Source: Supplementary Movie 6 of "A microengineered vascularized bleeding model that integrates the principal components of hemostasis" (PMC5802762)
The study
The authors line a microfluidic channel with a confluent layer of human endothelial cells, tear it mechanically by opening a pneumatic valve, and perfuse human whole blood so that it "bleeds" into a wound channel, to study how bleeding stops.

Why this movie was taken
It follows phosphatidylserine (PSer) on cell surfaces after injury, using healthy-donor blood perfused at 500 per second. Endothelial cells (probably HUVECs, the standard for this shear rate) carry a plasma membrane stain (blue); platelets are labelled with anti-CD41 (green); annexin V (red) binds exposed PSer. The panels appear to be: top, platelets, endothelial membrane and annexin V, left to right; bottom, transmitted light (left) and merge (middle); bottom right is empty. The vascular channel runs horizontally; the wound channel opens from it vertically. Confocal time lapse, about 6 frames per min; a printed clock gives seconds, reading 1740 s at the end. Scale bar 50 µm. The file opens with a title card.

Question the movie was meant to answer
After mechanical injury, on which cells, where and when does annexin V binding appear, if at all?

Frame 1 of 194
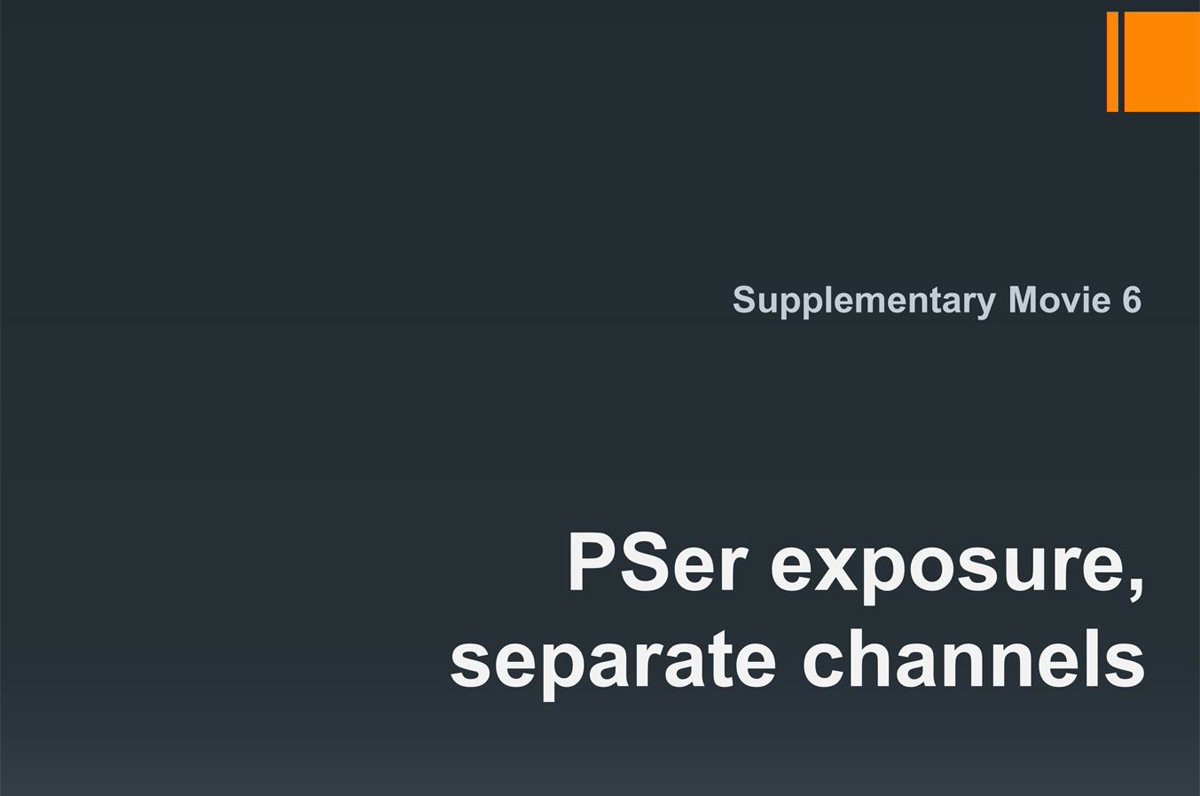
The system is a small artificial vessel: human endothelial cells form a confluent lining that separates flowing whole blood from a side channel standing in for the tissue. An intact endothelium keeps blood fluid by inhibiting platelets and limiting thrombin. Once torn, it lets blood escape; from other work, platelets then adhere to exposed matrix and von Willebrand factor, activate and aggregate through αIIbβ3 (its αIIb subunit is CD41), while tissue factor starts coagulation and fibrin binds the plug.

Phosphatidylserine links these two arms. Resting cells use flippases to hold it in the inner membrane leaflet. A large, sustained calcium rise activates the scramblase TMEM16F, and the exposed lipid gives tenase and prothrombinase a surface on which to make thrombin. Strongly activated platelets do this, but so can injured or dying endothelial cells, and a ruptured membrane also lets annexin V reach the inner leaflet. Annexin V binding therefore reports accessible phosphatidylserine, not thrombin itself, and the experiment asks which cells at the wound provide it, and when.

This frame is only the title card, announcing phosphatidylserine exposure in separate channels. It shows no cells, so the state of the endothelium, the platelets and annexin V binding is still unknown.

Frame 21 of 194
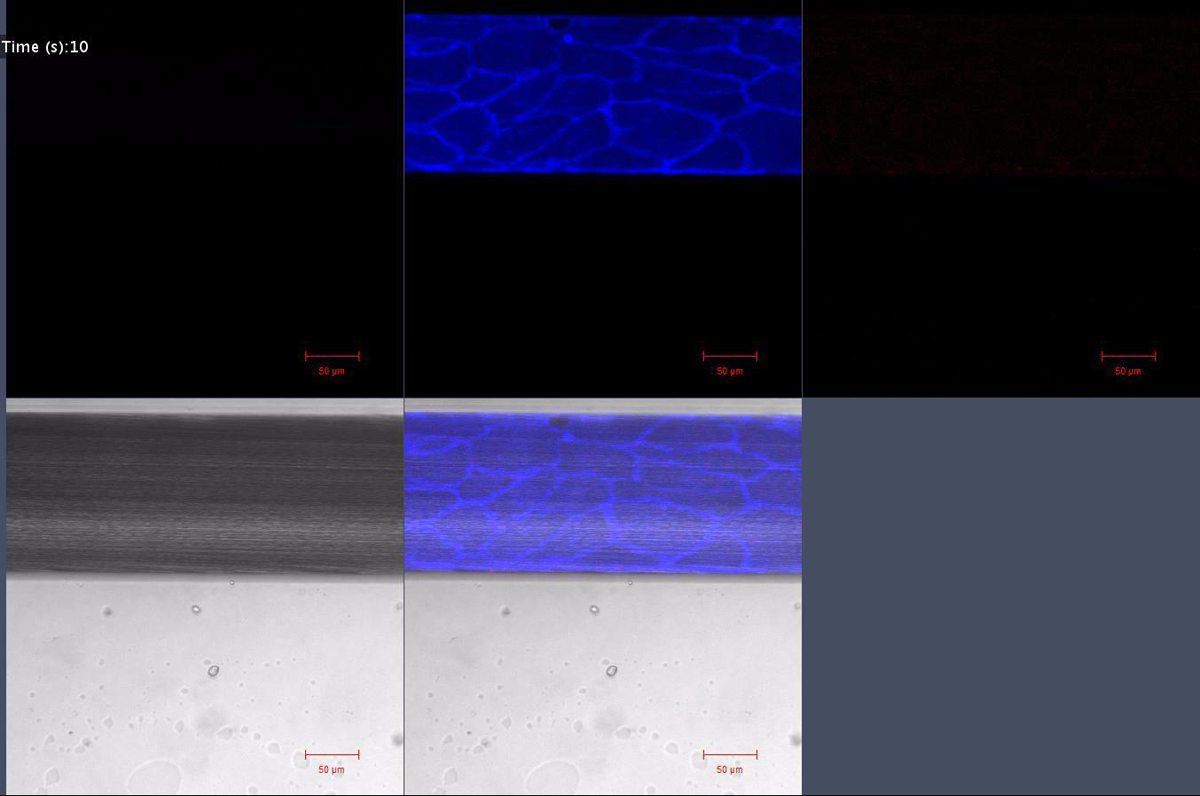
At 10 s the vessel is still intact, and its endothelium keeps the passing blood quiescent. Membrane stain outlines closely joined, polygonal endothelial cells across the vascular channel. Red cells darken the lumen and blur into streaks along it, so blood is flowing, but none has entered the side where the wound will open.

No CD41-labelled platelets have settled on the lining; those in the stream probably pass too fast to resolve. This fits a surface that hides matrix and, from other work, releases nitric oxide and prostacyclin to restrain platelets. A small unstained patch at the upper wall, perhaps a gap or a poorly stained cell, has not collected platelets either.

Annexin V shows only a faint haze within the lumen, probably unbound probe or background, and one or two weak specks at the lower wall. Most endothelial cells therefore keep phosphatidylserine inside, which sets the pre-injury baseline.

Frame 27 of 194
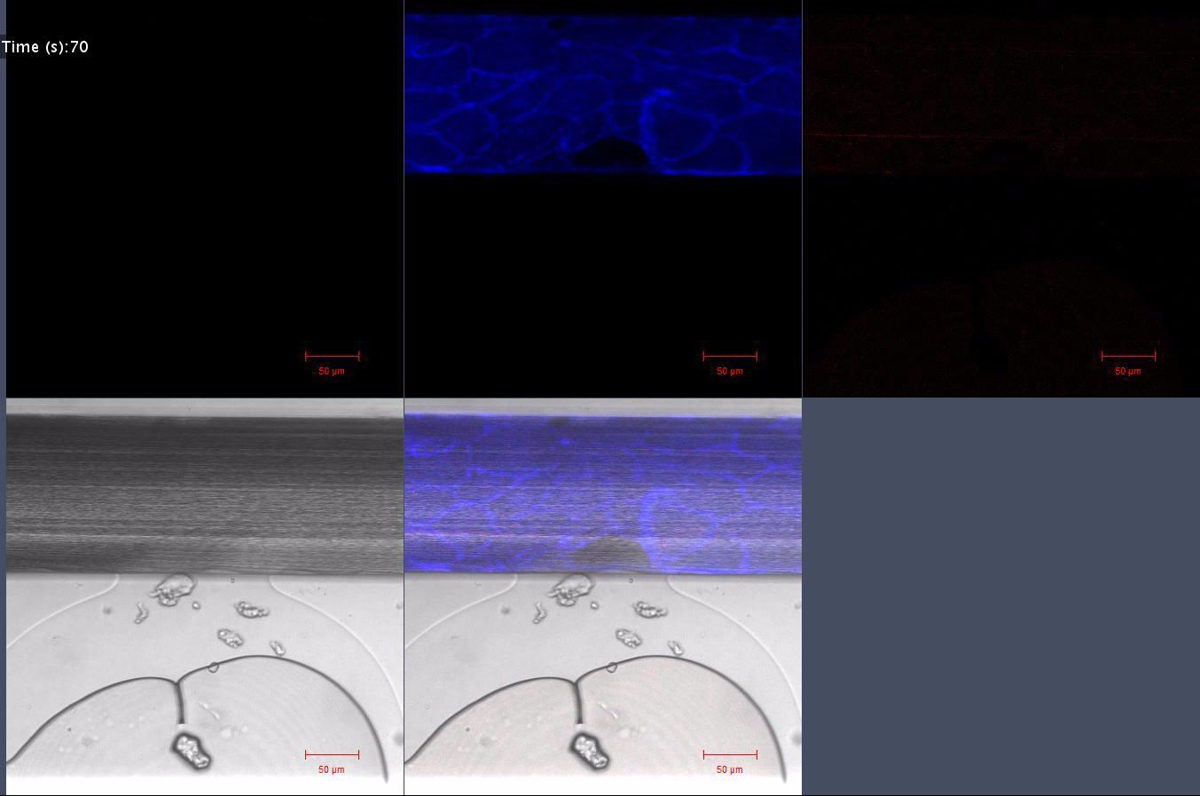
The endothelium has just been torn as the valve wall pulls away. The arc marking the opening valve lies about 20 µm from the vessel at 40 s and about 5 µm away at 60 s, yet the endothelial cells beside it keep their continuous borders. By 70 s it has broken through, opening a mouth about 140 µm wide, and the cells spanning it have failed, leaving an unstained gap roughly 70 µm wide and 30 µm deep at the vessel's lower wall. The thick, bright membrane edge beside it is probably a cell margin that recoiled and folded once its junctions or attachments gave way. Weaker outlines elsewhere may partly reflect a focus shift.

Blood still streams along the vessel, and the wound space holds no visible red cells, so bleeding is not yet evident. A sharp, two-lobed front there is probably a boundary between air and fluid. The refractile fragments carry no detectable membrane stain, so they cannot be called endothelial debris.

No CD41 signal marks the gap, and annexin V does not outline the torn edge. Its thin streak in the lumen is probably something carried past during scanning; the faint haze filling the region beyond the front looks nonspecific. Tearing alone has thus produced no detectable phosphatidylserine exposure here within one frame, at most 10 s.

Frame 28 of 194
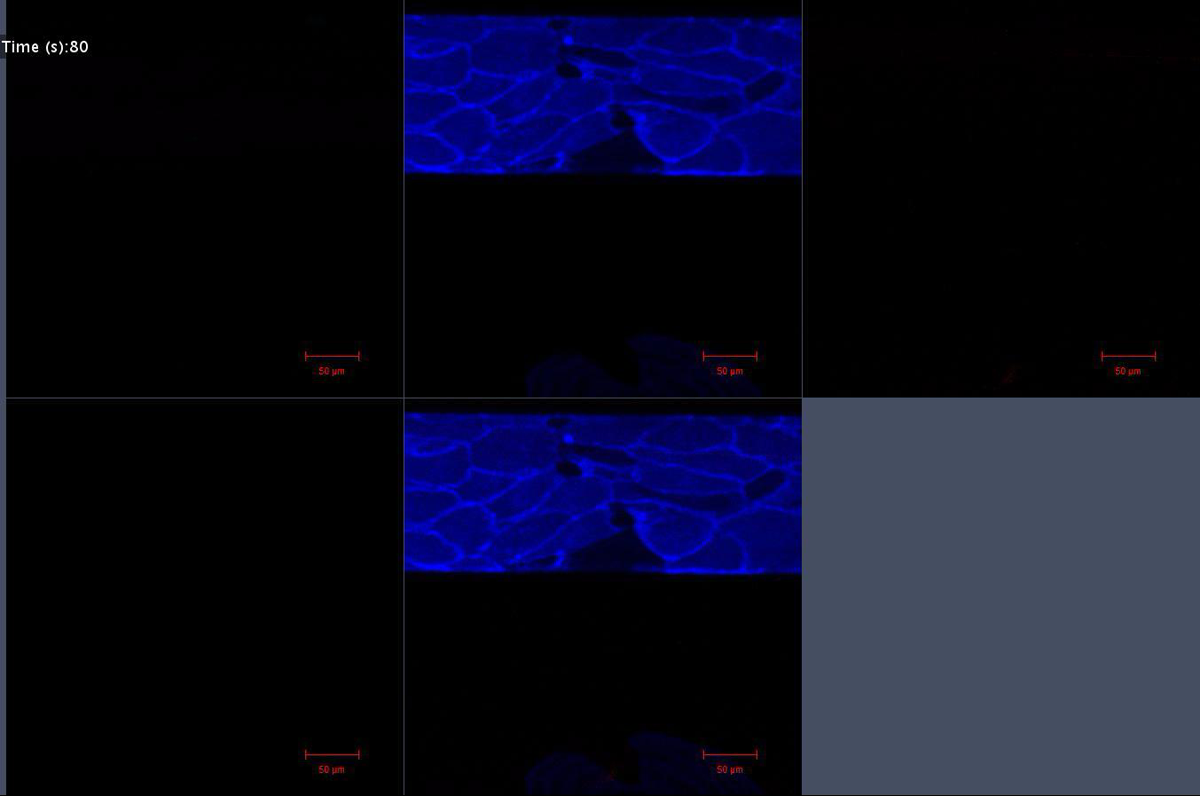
The injury proves wider than the tear: several endothelial cells still in place across the vessel have lost membrane stain. At 80 s the gap at the lower vessel wall is roughly triangular, about 90 µm wide and now about 55 µm deep, tapering inward to a small second hole. Beyond it, dark elongated patches lie within or along cells deeper in the sheet that were evenly stained at 60 s. The patches keep only about half their earlier stain, while undisturbed neighbours return to their pre-injury brightness, so refocusing after the dim view at 70 s cannot explain the difference. These cells may have been stretched thin, partly peeled off, or lost membrane; which is not visible. A rounded hole near the far wall is probably a true separation.

The thick membrane margin beside the gap persists, consistent with a recoiled, folded edge.

No CD41 signal marks the gap, and annexin V does not outline its edge. Even the earlier annexin V haze in the lumen has almost vanished, so weak exposure could be missed at this setting. Transmitted light is blank, leaving blood flow and bleeding unassessable here.

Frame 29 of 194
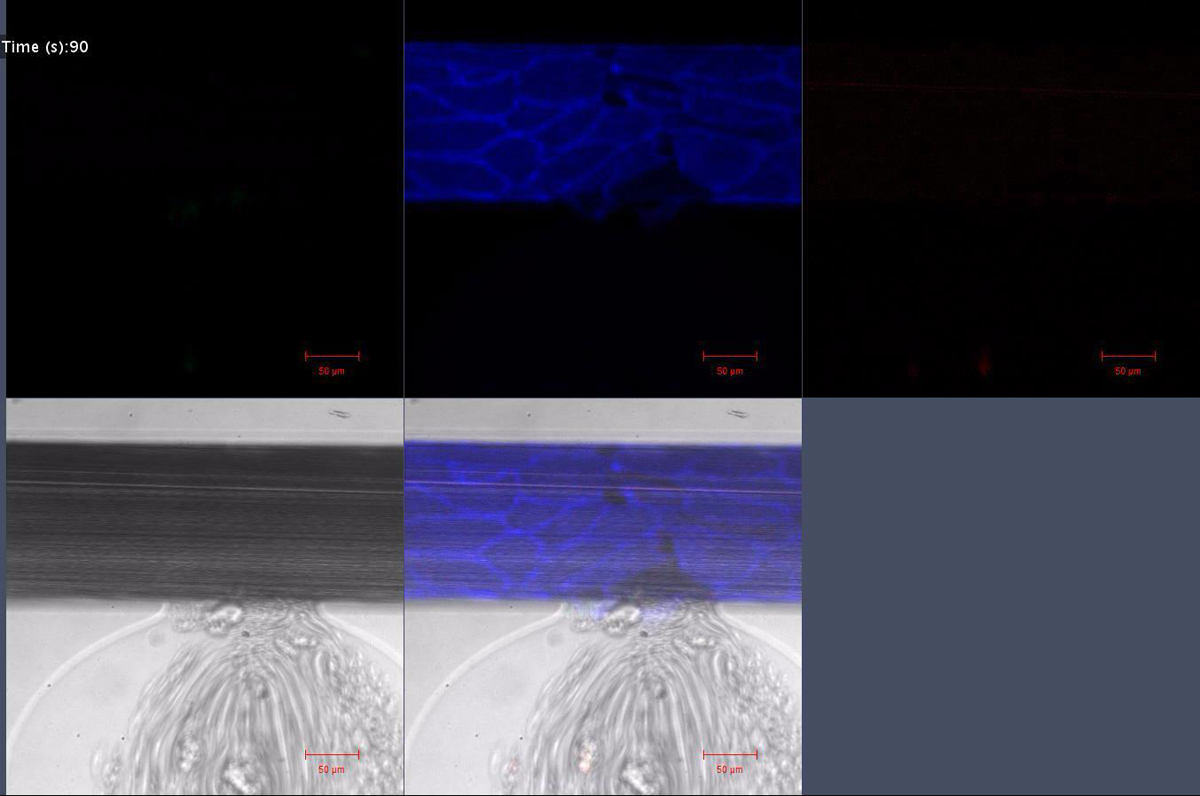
The vessel is now bleeding: blood pushes through the torn lining and spreads in the wound space, where pale streaks fan out from the opening. The escaping stream looks far paler than the packed red cells still flowing along the vessel, probably because it is diluted by fluid already there. Transmitted light was blank at 80 s, so the bleed became visible somewhere between 70 and 90 s.

Endothelial cells have not resealed the gap. Membrane-stained pieces now project past the vessel wall into the wound mouth, probably a torn flap carried outward by the escaping blood, although the view has also shifted.

The first faint CD41 signal appears around this mouth, consistent with early platelet adhesion. Annexin V does not outline the torn edge, but one or two barely detectable points already sit on the torn margin. More clearly, it marks two specks deeper in the wound, one overlapping weak CD41 on a refractile clump. These could be phosphatidylserine-exposing platelets on debris, but autofluorescence or nonspecific binding is equally plausible after so little time.

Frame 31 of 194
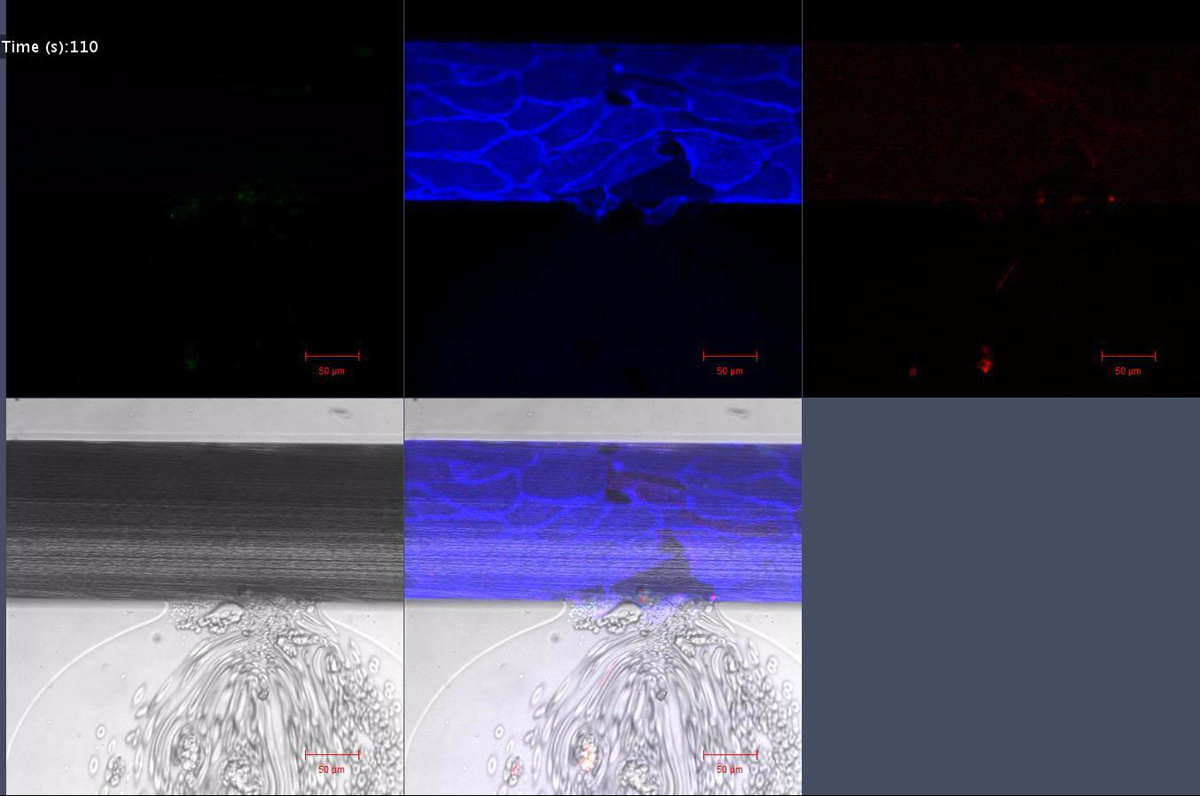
Bleeding continues through the open tear while the first platelets hold on and annexin V begins to bind whole damaged endothelial cells. From 90 to 110 s red cells still streak through the centre of the wound, but many at the edges of the fan are now resolved singly, so flow there is probably slow. The torn endothelial flaps keep their shape, suggesting they remain anchored, and the gap shows no closure.

CD41 specks persist along the wound mouth, as expected for adherent platelets rather than passing ones; no plug spans the opening. Faint CD41 also lines the dark edge of a damaged cell deeper in the sheet and a spot on the far wall, so platelets are finding other exposed places.

Annexin V marks discrete points at the torn margin, one apparently with CD41 and another with endothelial membrane stain. More broadly, it faintly covers two cells that looked poorly stained at 80 s, the folded margin and the cell on the tear's other side, at up to about one and a half times the level over intact neighbours. These cells were therefore already accessible to annexin V within 40 s of the tear, perhaps earlier, because the whole view sharpened at 110 s. The deeper clump keeps both markers, making stuck platelets somewhat likelier there, though autofluorescence remains possible.

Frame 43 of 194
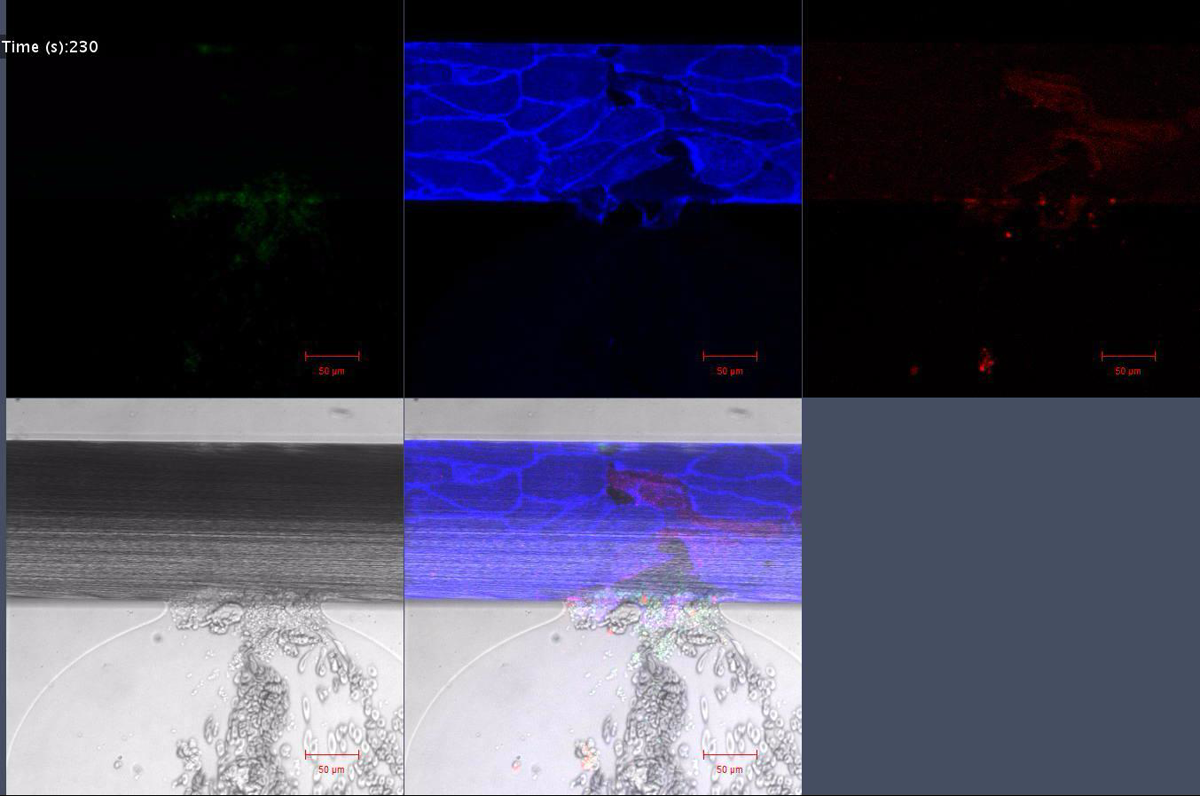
Platelets are now building a plug that slows and narrows the bleed, while damaged endothelial cells become the broadest phosphatidylserine surface. CD41 signal thickens at the wound mouth and extends into the wound. The escaping stream narrows until, between 210 and 230 s, its streaks give way to individually resolved, packed red cells, which still change places from frame to frame. The vessel still flows and the endothelial gap has not closed, so the obstruction probably lies in the platelet mass, perhaps with fibrin, which is unlabelled.

Annexin V brightens steadily across the same few whole endothelial cells around the tear and upstream or downstream of it, largely without CD41. The line of platelets along the edge of one of them peaks by about 190 s and then dwindles, so adhesion there is transient. More distant neighbours stay negative, and the cell on one margin of the tear shows little beyond its folded rim. Stretch-induced calcium entry with scrambling, or membrane rupture, could explain the binding; slow probe binding may contribute to the gradual rise. At the plug, annexin V marks scattered points and the torn flaps, so most platelets show no detectable exposure.

CD41 also appears at the unstained upper-wall patch, suggesting a real gap there.

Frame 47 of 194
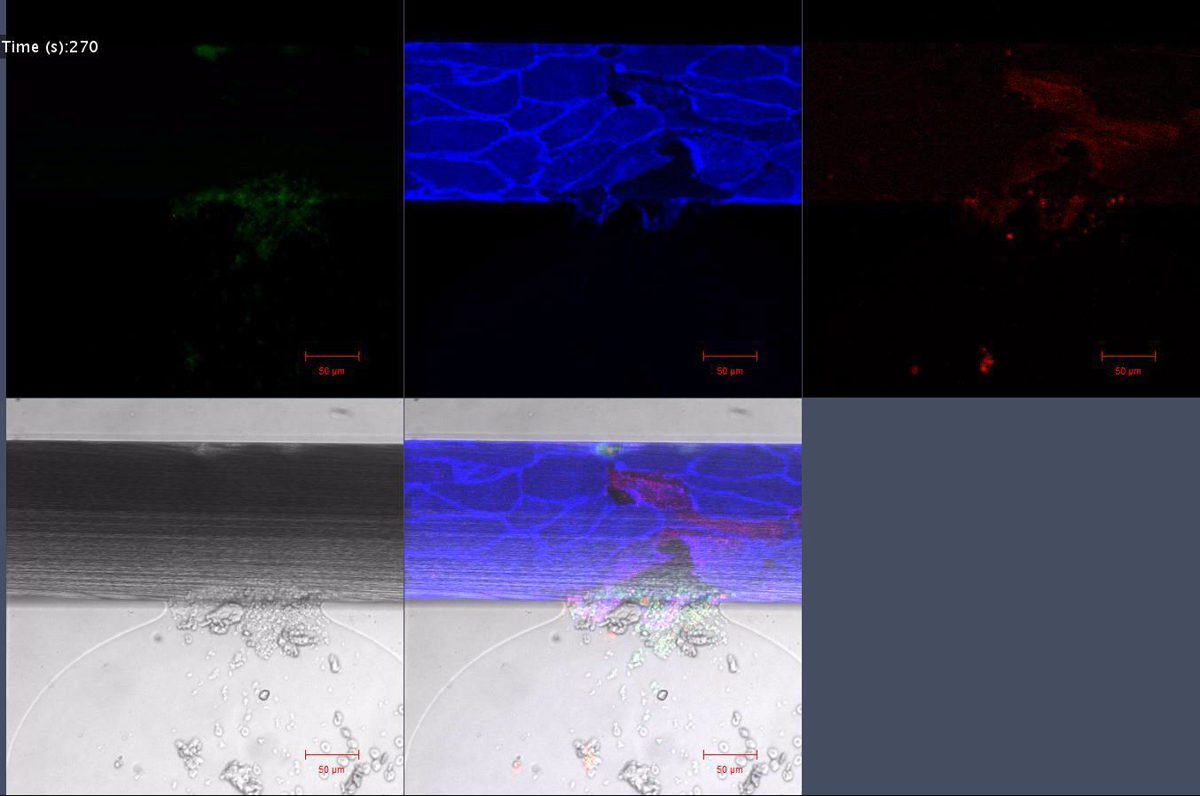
The platelet plug now holds back nearly all red cells, about 200 s after the tear. The leak shuts in steps: at 240 s the packed column has split and shifted to one side of the plug, by 250 s it thins, more cells still slip out at 260 s, and by 270 s almost none follow. Some cells are stretched as if drawn through narrow channels. Those already out have largely cleared, so fluid probably still moves, perhaps plasma seeping through a plug too tight for most red cells.

CD41 signal becomes denser at the mouth, consistent with platelet recruitment and perhaps contraction; fibrin remains unseen. The endothelial gap is unchanged, and blood still flows past it.

Annexin V stays on the same few endothelial cells, without obvious spread, and on scattered points in the plug. A small annexin V point now accompanies the growing CD41 patch at the upper wall, suggesting a few procoagulant platelets there.

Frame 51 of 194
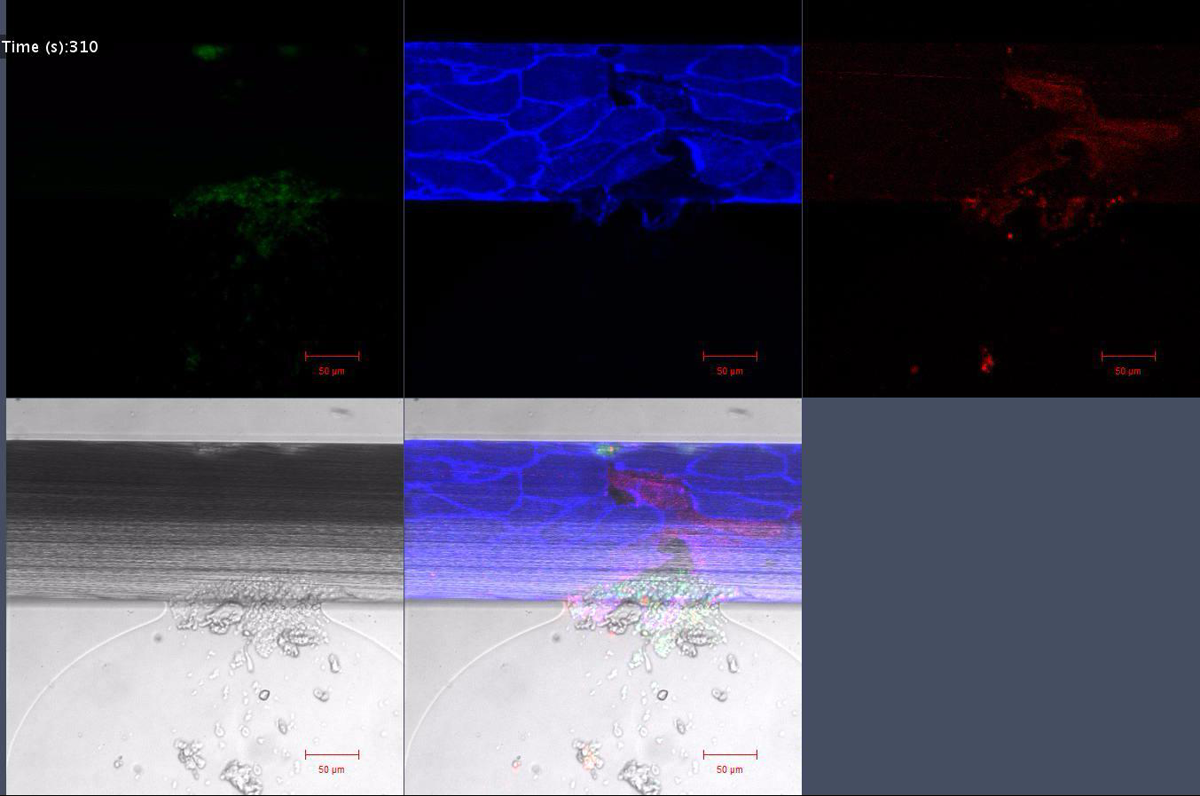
The plug is now growing mainly on its blood-facing side, where passing blood can keep delivering platelets. Between 270 and 310 s, CD41 signal there rises by roughly 70%, spreads a little further along the vessel side, and the granular mass bulges slightly more into the lumen. The part within the wound hardly changes.

The seal to red cells largely holds but is not perfect. Loose cells clear from the wound by about 290 s, then at 310 s about three new ones appear below the plug, one elongated near its tip, as if squeezed through a remaining channel. Slow plasma seepage probably persists.

Annexin V strengthens modestly on the same endothelial cells, including those bordering the unclosed gap, without clearly recruiting neighbours. This fits a fixed set of damaged cells still exposing phosphatidylserine or still binding probe. The newly CD41-bright luminal layer shows little matching annexin V, so most of those platelets probably aggregate without becoming procoagulant. A second CD41 patch is also becoming clearer along the upper wall.

